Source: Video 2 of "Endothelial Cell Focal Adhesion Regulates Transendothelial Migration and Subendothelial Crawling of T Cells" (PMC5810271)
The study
The authors use label-free imaging to follow mouse T cells (DO11.10 T blasts) interacting with a monolayer of mouse brain endothelial cells (bEnd.3) on gelatin-coated glass, and ask how endothelial adhesion to the substrate relates to T cell behaviour. By the standard protocol, the monolayer is treated with TNF-α (4 h) and SDF-1α (10 min), and imaged in a flow chamber at 37°C under 2 dyne/cm² shear.

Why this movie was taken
It follows one representative T cell at the monolayer. Left: differential interference contrast (DIC), where a cell on top of the monolayer has dark shadows at its edges. Right: interference reflection microscopy (IRM) of the same field, where darker means membrane closer to the glass; endothelial cells give their own patterns. Red marks are endothelial focal adhesions highlighted by the authors; a yellow outline, if present, is the boundary of a T cell part underneath the endothelium. There are 18 frames, 20 s apart, clock 00:00 to 05:40 (mm:ss). Scale bar probably 10 µm (from the matching figure).

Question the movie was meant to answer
How does the T cell behave, above and below the monolayer, in relation to the marked focal adhesions?

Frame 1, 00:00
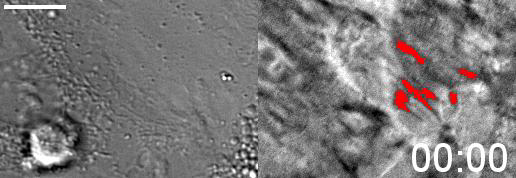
The system is a model of a brain vessel wall under inflammation: a T blast on a bEnd.3 endothelial monolayer, which grips the gelatin-coated glass through focal adhesions. In such adhesions, clustered integrins link the matrix to actin bundles, holding the basal membrane close to the substrate. TNF-α is known to raise endothelial ICAM-1 and VCAM-1, and SDF-1α, through CXCR4, helps activate T cell integrins. A captured T cell can then resist shear, polarise, crawl and probe for a way through, between or through endothelial cells. Once below, it must squeeze between endothelium and substrate, so focal adhesions could act as obstacles, guides or places to avoid. The experiment asks which.

At this moment the T cell is still on the apical side. Its body is compact and high, about 7–8 µm across if the bar is 10 µm, with strong dark edge shadows in DIC and no outlined part underneath in IRM. It lies beside a granule-rich strip of endothelial cytoplasm, roughly 15 µm from the nearest marked adhesions, which sit under a smoother, probably thinner endothelial region. Other dark IRM streaks show that the endothelium comes close to the glass elsewhere too, so the marks may be only a subset of its contacts. One frame cannot show whether the T cell is arrested or already crawling.

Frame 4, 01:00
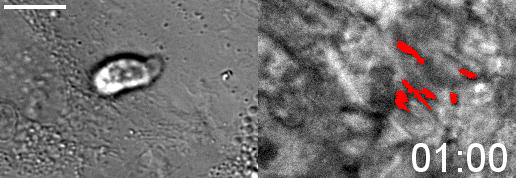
The T cell was not arrested: it crawls over the apical endothelium, leaving the granule-rich strip for the thinner region with the marked adhesions. It travels about 16 µm in one minute, slowing from roughly 8 to 6 to 2–3 µm per 20 s. That is fast for a T cell, so shear may help, but its changing polarity argues against passive drift. It drags a tapered rear at 00:20 and spreads a broad, thin lamellipodium ahead at 00:40, as expected from actin polymerisation in front and myosin contraction behind, with integrins gripping ICAM-1.

By 01:00 it has contracted into an elongated body with a small leading protrusion, its front between the upper and lower marked adhesions. Strong edge shadows keep the body on top. A new dark IRM patch, roughly 4 by 8 µm, lies partly beneath it, beside the lower cluster. The body left no such mark in IRM where it lay at 00:00, 00:20 or 00:40, so its mere pressure from above explains the patch poorly. More likely a first thin process has found a way through and is spreading on the glass below. Active pulling or pushing of the endothelium toward the glass remains possible, because no part underneath is outlined.

Near where the T cell started, a second, flat cell without strong shadows appears with a dark contact of its own.

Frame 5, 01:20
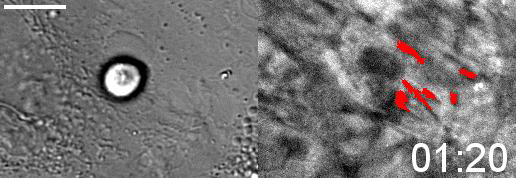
The T cell has stopped advancing and drawn itself into a ball. It retracts the leading protrusion that had reached between the marked adhesions, and its length falls from about 11–12 to 8 µm while its centre shifts only about 1 µm. Strong shadows all around show that the body is still apical and now stands tall. Staying put under shear means that it remains anchored, so this is probably actomyosin contraction around a held site rather than detachment.

The anchor probably already reaches below. The contact of 01:00 has not simply moved: its part beside the lower cluster is still dark, while a larger patch has spread from it to lie partly under and partly beside the rounded body, just short of the upper adhesion. Contact therefore grows as the body shrinks, the opposite of what pressure from the body would give. A faint arc in DIC, without strong shadows, borders a flat area on the same side. Together these suggest a thin protrusion beneath the endothelium, although a very thin apical lamellipodium remains possible. The patch does not visibly overlap the marked adhesions.

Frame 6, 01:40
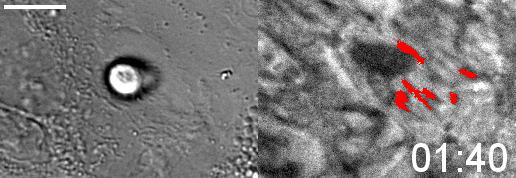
The T cell is now probably spreading beneath the endothelium while most of its body stays on top. The dark IRM patch near the upper adhesion lengthens from about 7 to 10–11 µm without widening much, extending both away from the marked adhesions and toward them. The older contact beside the lower cluster shrinks to a narrow remnant, so the cell is shifting its grip. The faint DIC arc moves outward on the same side. The body shifts only about 1 µm and keeps strong shadows, so pressure from above cannot easily explain the growth. In a companion recording of this study, a rounded cell labelled as transmigrating shows the same combination of tall body, flat arc and dark patch, which strengthens the reading as a thin subendothelial protrusion. Actin polymerisation probably drives it between endothelium and glass, anchoring the cell against shear.

On one side, the patch now borders the upper adhesion without visibly passing it, and a gap remains from the lower cluster. In that gap the endothelium has turned paler than at the start, as if lifted from the glass ahead of the front. The adhesion may be an obstacle, but one interval cannot separate blockage from a front still arriving.

Above, a small, weakly shadowed lobe appears on the side of the body facing the marked adhesions, so the apical part also remains active.

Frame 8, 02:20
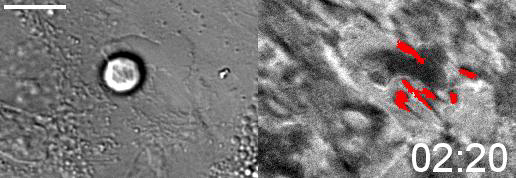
The T cell now threads its probable subendothelial protrusion through the gap between the upper and lower focal adhesions, which is about 3 µm wide. The close-contact front advances about 2 µm by 02:00, then roughly 3 µm more, broadening past the lower end of the upper adhesion. Its lower border curves around the tip of the lower cluster. So the pause at 01:40 was a front still arriving, not a lasting block. At 02:00 the endothelium just ahead of the front is paler than at the start, then turns dark when the front reaches it. The protrusion probably peels or wedges the endothelium off the glass as it goes, while the integrin-anchored spots leave less room and steer it between them. Neutrophils too steer around endothelial focal adhesions and can pass gaps as small as 2 µm (PMC8167051). The marks hide any membrane directly beneath them.

By 02:20 the rear contact fades over several micrometres, leaving a small dark remnant under the body, so the contact now travels as well as extends. Adhesion is probably being built in front and released behind. The faint DIC arc reaches the same position as the IRM front, strengthening the case for a protrusion below. Above, the T cell has withdrawn its lobe and stays round, strongly shadowed and nearly stationary, so most of its body has yet to cross.

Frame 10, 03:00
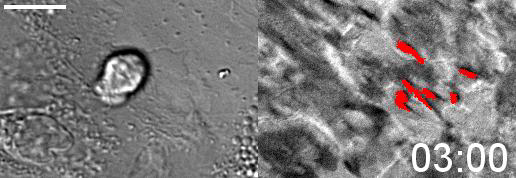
The T cell first pushes its probable subendothelial protrusion onward, then pulls much of it back, so this passage was a probe and not yet a commitment to cross. By 02:40 the close-contact front tapers about 2 µm further along the lower cluster, stopping beside the small marked adhesion beyond it. By 03:00 the front has retreated roughly 3 µm, and a paler, smaller contact remains between the upper and lower adhesions. The vacated strip is now paler than before the probe arrived, so the endothelium there is probably still held off the glass. In DIC a faint, flat outline still reaches past the remaining contact, suggesting that the protrusion loses its grip on the glass before it is fully drawn back, as actin growth stops and contraction takes over. The adhesion-rich route may have been too confined, but the gaps ahead, about 2.5–3 µm, are hardly tighter than the one already passed, so spontaneous retraction is equally possible.

Meanwhile, the T cell's rounded body elongates and sends a weakly shadowed lobe away from the adhesions, with a diffuse dark contact newly developing below it. The cell is probably repolarising, opening a second protrusion on that side, although whether this lobe lies above or beneath the endothelium is unclear. The strongly shadowed main body remains on top.

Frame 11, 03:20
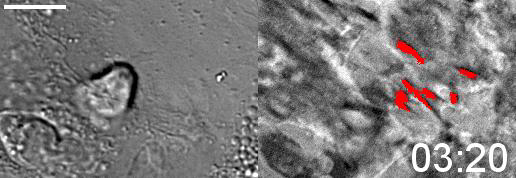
The T cell now abandons the adhesion-rich route and throws its body the opposite way, while a second, smaller contact develops below it. Its centre shifts about 3–4 µm away from the marked adhesions, and the side facing them draws in by about 2 µm. The small lobe of 03:00 becomes a broad, flattened front reaching the edge of the granule-rich strip.

The strong shadow disappears along this front but persists around the rear and upper edge, ending abruptly at both sides. This could mean that the front is slipping under a thin endothelial cover, or simply that it has flattened on top; the bulk of the cell has not clearly crossed.

In IRM, the contact between the upper and lower adhesions has largely faded and left a pale band, and the flat DIC outline there is gone, so the first probe has been withdrawn. The dark contact that remains is patchy and lies under the body, darkest on the near side of the lower cluster. Because this cell's body leaves no mark in IRM while it crawls on top, part of the cell is probably still below, holding on or probing again. Myosin contraction at the rear probably helps drive cytoplasm into the new front, where no marked adhesions stand in the way.

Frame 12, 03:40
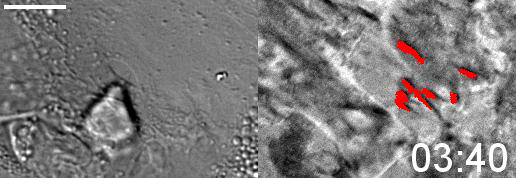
The T cell lets go of the place where it had been anchored and drives its body along the granule-rich strip. Its centre moves about 4 µm, past the side of the lower cluster without visibly crossing it. The broad lobe of 03:20 is withdrawn, and strong shadow now runs along that flank, so most of the body is on top. The rear tapers into a knob, set off from the rounder body by a slight neck. This looks like a uropod, probably squeezed by myosin while the front extends.

The knob still touches the anchoring site, where the departing body uncovers a thin, leaf-shaped outline about 6 µm long and 2–2.5 µm wide. It was not there before the T cell arrived. It may be an opening, or a lifted endothelial edge, through which the probe had passed, and the narrow rear may be the last part pulled free. DIC alone cannot show whether this is a hole, and its position along the edge of the granule-rich strip leaves both a junction and a pore through one cell possible.

In IRM, both the first probe's contact and the later one under the body are gone. The area beside the lower cluster is uniformly pale, where it was patterned before the probe. A flat, unshadowed margin lies ahead of the body, but endothelial patterns hide any contact beneath it.

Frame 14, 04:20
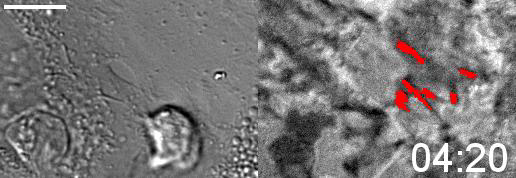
The T cell returns to fast apical crawling, so it is searching for a new site and not yet crossing. Its body moves about 5–6 µm per 20 s, turning to pass alongside the lower adhesion cluster. At 04:00 it is stretched into a wedge, with a pointed rear and a thin arched lobe on the adhesion side. By 04:20 the rear has been pulled in, leaving a fine line where it had been, perhaps a retraction fibre or an endothelial fold, and a thin rim borders the compact body ahead. This suggests actin-driven advance and myosin-driven rear release, perhaps helped by shear.

Strong shadows now surround most of the body, and no new dark contact appears beneath it, although the clock hides part of that area. The body edge reaches the cluster's lower tips, but from above these adhesions should pose little obstacle. Behind it, the endothelium recovers: the pale band between the upper and lower adhesions darkens almost to its starting level by 04:20, so the membrane has probably settled back onto the glass. The leaf-shaped outline at the old anchoring site is still present.

The second flat cell spreads its close contact to about 65 µm² by 04:00 and still holds about 50 µm² at 04:20. Its unshadowed body, shifting outline and granular rear make it probably another T cell, already below.

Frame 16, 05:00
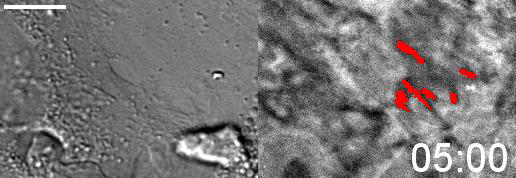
The T cell keeps crawling over the apical endothelium and leaves the lower adhesion cluster behind, heading for a patch of large endothelial vesicles or granules. Its body advances about 4 and then 3 µm per 20 s, slower than before. At 04:40 it is compact and blunt, with a faint rim ahead; by 05:00 it has a broad front at the granules and a tapered rear. This suggests continued actin-driven extension and myosin-driven rear release. Strong shadows along its side and front keep it on top, and no new dark contact appears in the part of IRM not covered by the clock. It has therefore not visibly resumed probing below, and passing the cluster from above did not stop it.

The other flat cell loses most of its close contact by 04:40, leaving a spot roughly 4–5 µm wide, which then shifts with the cell as it moves away. It has probably lifted much of its membrane while migrating; its likely position below remains unconfirmed.

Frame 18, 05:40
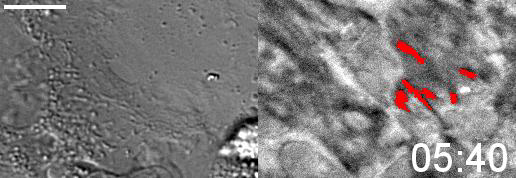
The T cell crawls out of view still on top of the endothelium, so the recording ends without transmigration. Its front reaches the granules and passes the field edge. The rear narrows into a uropod with a fine trailing thread by 05:20, advancing about 2–3 µm, then by a further 4–5 µm by 05:40 as the tail is drawn in. This fits another cycle of forward traction and myosin-driven rear release. Strong shadows persist on the visible part, and no dark contact appears beneath it where IRM is unobscured.

Behind it, the dark endothelial streak continuing from the lower adhesion cluster persists, so this contact outlasted the visit. At the old anchoring site one margin of the leaf-shaped outline remains sharp while the other has become hard to see, as if an opening or lifted edge were settling. Overall, the T cell probably sent a protrusion between the adhesions, withdrew it and moved past the cluster apically. Confinement by adhesions could explain the aborted probe, but one cell cannot establish that.

The other flat cell loses its last dark contact spot by 05:20, leaving a pale area. A thin, flat edge, probably its own, sweeps along the field border, about 9 µm in the last 20 s, so it has more likely moved on than come off the endothelium.

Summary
The inflamed endothelium grips the glass through focal adhesions, while a T cell crawls above it and probes for a way below. From 00:00 to 01:00 the T cell crawls apically about 16 µm to the adhesion-rich region, then rounds up and stays put. A dark close-contact patch appears partly under it at 01:00 and grows away from its nearly stationary body until 02:40, probably a thin actin-driven protrusion beneath the endothelium. It borders the upper adhesion at 01:40, threads the roughly 3 µm gap between the upper and lower adhesions by 02:20, and halts beside a small adhesion at 02:40. The endothelium turns pale just ahead of it, as if lifted from the glass, and settles back by 04:20. By 03:00 the probe has partly retreated; a second, smaller contact under the body at 03:00–03:20 is also gone by 03:40. The body, which kept its strong apical shadows through the first probe, then repolarises away from the adhesions and uncovers a leaf-shaped outline at its anchoring site. From 04:00 the T cell crawls quickly again, passes the lower cluster on top and leaves view by 05:40 without crossing. Cycles of front extension and rear release, probably myosin-driven, carry it.

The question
The movie answers partly. Above the monolayer, the adhesions did not visibly stop the T cell: its edge reached the lower cluster's tips at 04:20, and it moved on by 05:00. Below, the probable protrusion bordered the upper adhesion (01:40), curved around the lower cluster's tip (02:20), stopped beside a further adhesion (02:40) and withdrew (03:00–03:40). This fits adhesions acting as obstacles that steer or confine basolateral spreading, as shown for neutrophils, which can pass gaps as small as 2 µm (PMC8167051). However, the gaps where it stopped, about 2.5–3 µm, were hardly tighter than the one it had passed, so spontaneous retraction is possible. The marks hide membrane directly beneath them and do not change, so they cannot show whether the adhesions themselves weakened. No yellow outline confirms the subendothelial position, but two things support it: this cell's body left no IRM trace while crawling on top, and a cell labelled as transmigrating in a companion recording shows the same signs. One cell cannot establish cause.

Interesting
1. The T cell withdrew its probe after about two minutes and resumed fast crawling. Crossing may therefore stay reversible until the nucleus enters; T cells on brain endothelium are known to send many protrusions across before the nucleus goes through (PMC8121105). I am sure of the withdrawal, fairly sure of its position below. Labelling T cell membrane and nucleus in fast 3D imaging, with endothelial adhesions weakened or strengthened, would test this.

2. A leaf-shaped outline, about 6 by 2–2.5 µm, appeared where the T cell had been anchored and was absent before it came; one margin had become hard to see by the end. It may be the opening, closing again, or a lifted endothelial edge. It lies along the edge of the granule-rich strip, so I cannot say whether the route was through a junction or through one cell. VE-cadherin and membrane reporters would decide.

3. Another flat, unshadowed cell, present from 01:00, spread its close contact to about 65 µm² by 04:00, lost most of it by 04:40 and all by 05:20, as it left that area. It is probably a T cell already below, loosening its substrate grip to migrate. I am confident that the contact changed, less of the cell's identity. T cell labelling, combined with IRM and integrin blockade, would test whether contact loss accompanies faster movement.

